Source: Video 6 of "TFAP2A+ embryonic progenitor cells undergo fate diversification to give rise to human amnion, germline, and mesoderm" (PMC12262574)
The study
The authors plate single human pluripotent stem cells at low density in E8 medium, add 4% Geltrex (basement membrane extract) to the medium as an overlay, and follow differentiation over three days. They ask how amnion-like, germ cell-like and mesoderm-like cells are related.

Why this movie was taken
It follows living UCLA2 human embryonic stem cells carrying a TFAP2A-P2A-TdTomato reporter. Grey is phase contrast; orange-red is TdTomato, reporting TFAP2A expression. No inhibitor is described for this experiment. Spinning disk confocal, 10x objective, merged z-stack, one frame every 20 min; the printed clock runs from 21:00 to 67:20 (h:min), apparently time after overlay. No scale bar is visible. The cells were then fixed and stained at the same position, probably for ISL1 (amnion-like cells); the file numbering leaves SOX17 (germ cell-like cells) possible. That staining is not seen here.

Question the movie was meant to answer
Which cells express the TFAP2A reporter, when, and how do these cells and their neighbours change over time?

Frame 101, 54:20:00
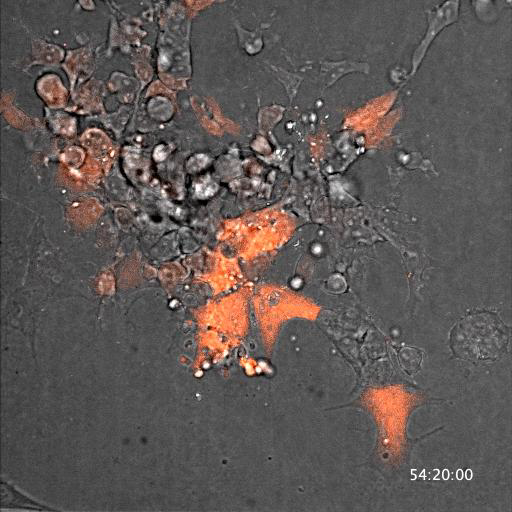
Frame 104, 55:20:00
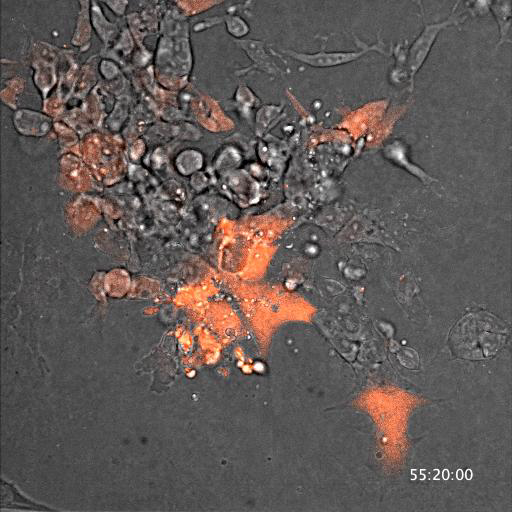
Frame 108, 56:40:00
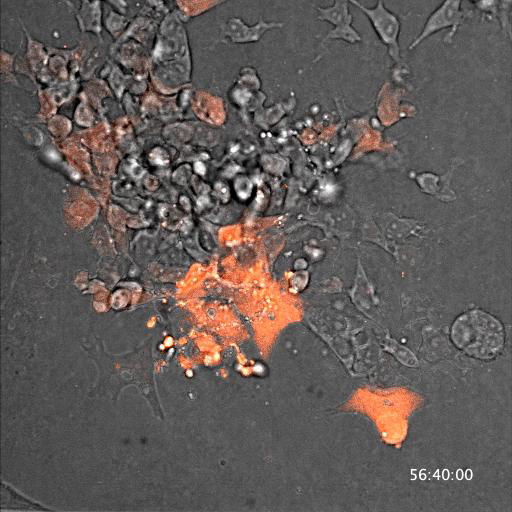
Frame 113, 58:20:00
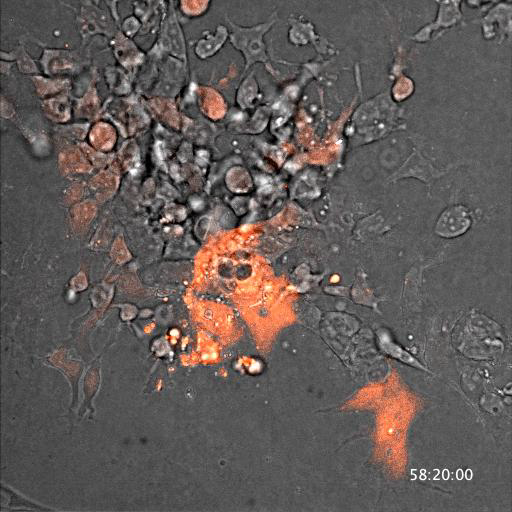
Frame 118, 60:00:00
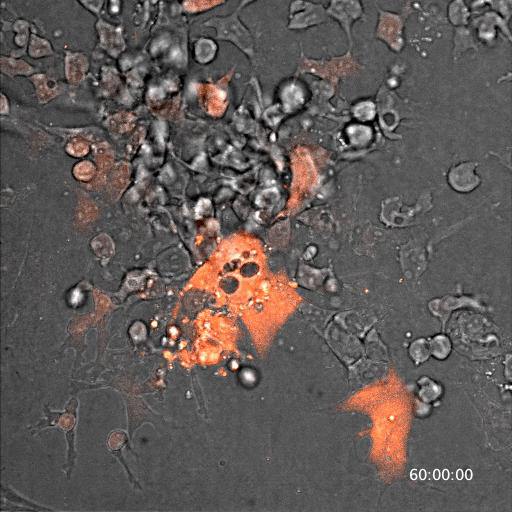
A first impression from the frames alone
Large reporter-excluding vacuoles may begin as an engulfed round cell. Frames: at 55:20 a round or blocky area with little reporter is framed by a thin bright rim. A greyish reporter-poor area lies nearby at 56:40, a full dark disc at 57:40, two lobes at 58:20, and several smooth-walled ovals by 59:20. My notes separate the rimmed cell, whose occupant seemed lost by 56:00, from the later vacuoles, but they lie in nearly the same place and follow each other within about 2 h. Known from other cells: a cell invading or swallowed by a neighbour can be degraded in a large vacuole. Inference: the vacuoles may be remnants of entosis or phagocytosis rather than a stress response. Against this, the merged z-stack cannot show enclosure, and the occupant may simply have moved away.

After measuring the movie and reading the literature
Cell holes seen; swallowed-cell origin not shown
In one film, glowing stem-cell derivatives in a patch that later stains for an amnion marker develop large clear holes, but the merged images cannot show that the holes began as a swallowed neighbour, and no swallowed cell was seen being digested.

The tests that would settle this claim (separate z-slices, a membrane label, lysosomal markers, dextran) cannot be run on the deposited film. There is one candidate sequence in one field, so nothing here supports a general statement about amnion-like cells.

As the colony breaks up on day 3, strongly TFAP2A-reporting cells flatten beneath the old cord junction; the paper finds ISL1 in this patch after fixation. The first reader saw a framed pale body at 55:20, then reporter-free holes by 59:20, and asked whether the holes were remains of a swallowed cell.

Both end points are seen. The reporter-only copy of this field (Supplement 7) shows a rimmed body at 104-105, a disc about 30 px wide at 111, two discs at 113 and several smooth ovals from 115. The ovals carry 0.10-0.21 of the surrounding reporter, have phase rims, last for hours and later show septa. A display artefact is unlikely.

The link between them is not established. Pale patches precede frame 104. Reporter at the site falls, rises and falls again. The pale area is open to the outside at the 35% level in 3 of 10 frames from 104 to 113, and closed in 7 of 10 with modest barriers; the late ovals have barriers of at least 0.60 in 8 of 10 frames. Of two round bodies framed at 111, one most likely leaves intact by 114; the other is not seen to leave.

These tests have limits. The visible hole in Supplement 3 also gives low barriers in 8 of 26 frames, so a low value does not prove an opening. Patch matching is also poor at 113-116, when holes are plain. I therefore call the origin undecided rather than refuted.

A simpler route appears in one of three other fields: in Supplement 3 a gap between labelled cells becomes surrounded at about 22 h and is followed as lobed holes for about 20 h, without a visible inner cell but also without phase. The paper reports cavities in these colonies. I favour overlapping cells with closing clefts (about 50%), then self-made vacuoles (about 30%), then engulfment (about 15%). ROCK inhibitor had been withdrawn by then, so entosis was not blocked.

The nearest opened paper shows mouse embryonic stem cells entering mesenchymal stem cells by entosis with internalisation proved. What remains new is small: long-lived reporter-poor holes, undescribed in the passages and Fig. 4 panels I examined.

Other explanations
1. Vacuoles made by the cell itself (macropinocytic, endolysosomal, apical-type): about 30%. For: smooth, reporter-poor, persistent, mutually touching ovals; a small vacuole in the adjacent labelled cell from about 101. Against: a larger pale disc precedes them at the same place at 111-112. No dextran or organelle marker.

2. Engulfed cell or corpse digested in a vacuole (entosis or phagocytosis): about 15%. For: place and timing; disc then smaller ovals resembles vacuole fission; closed at the 35% level in 7 of 10 frames; ROCK inhibitor was removed 24 h after seeding, so it did not block entosis at 55 h; bright debris nearby. Against: no stable enclosed cell or shrinking remnant seen in the one sequence; the site brightens again at 107-108; one neighbour exits; disc to two ovals takes 40 min (111-113), which I judge fast for whole-cell digestion.

3. Nuclei excluding the reporter: about 3%. Against: septate smooth lobes without nucleoli, and no dark nucleus in the isolated labelled cell. DAPI in Fig. 4i is too small to decide.

4. Display, compression or focus artefact for the late ovals: about 2%; the reporter-only file and the phase layer agree.

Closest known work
Nearest opened: PMC5101832. Mouse embryonic stem cells invade mesenchymal stem cells by entosis, sit in a large vacuole and can be degraded or released. Same: a pluripotent cell type can be the inner cell. Differs: two-colour co-culture with internalisation shown by staining; mouse; no amnion-like host.
- PMC7822940 (opened): MCF10A entotic vacuoles acidify as the inner cell dies; cites fusion and fission in clearance. Differs: an enclosed cell is demonstrated.
- PMC12262574 (source, opened): multicellular lumens; these holes are not discussed in what I read.
- Abstracts only: PMC9816111 and PMC10907354, PMC9627701.
- Krajcovic et al. 2013 on entotic vacuole fission: only in a reference list, not opened.
What is left as new: only an unreported description of long-lived reporter-poor holes in two fields. Engulfment in this system is not shown.

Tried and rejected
- Threshold-filled holes on the colour merge: merged and split with noise; colour compression blocks. Replaced by Supplement 7.
- Automatic hole detector: flags gaps between cells and misses the Supplement 3 hole; not used.
- Phase texture: early bodies sd 14-29, late ovals 11-15; overlapping, not decisive.
- Patch matching as an identity test: also low when holes are clear at 113-116; only weak support.
- Escape barrier as proof of opening: reads low on a visible hole in 8 of 26 frames. Verdict lowered from 'not supported' to 'cannot tell'.
- Ovoid with a vacuole at 123-131 as a labelled cell-in-cell: overlap in the merged stack explains it equally well.

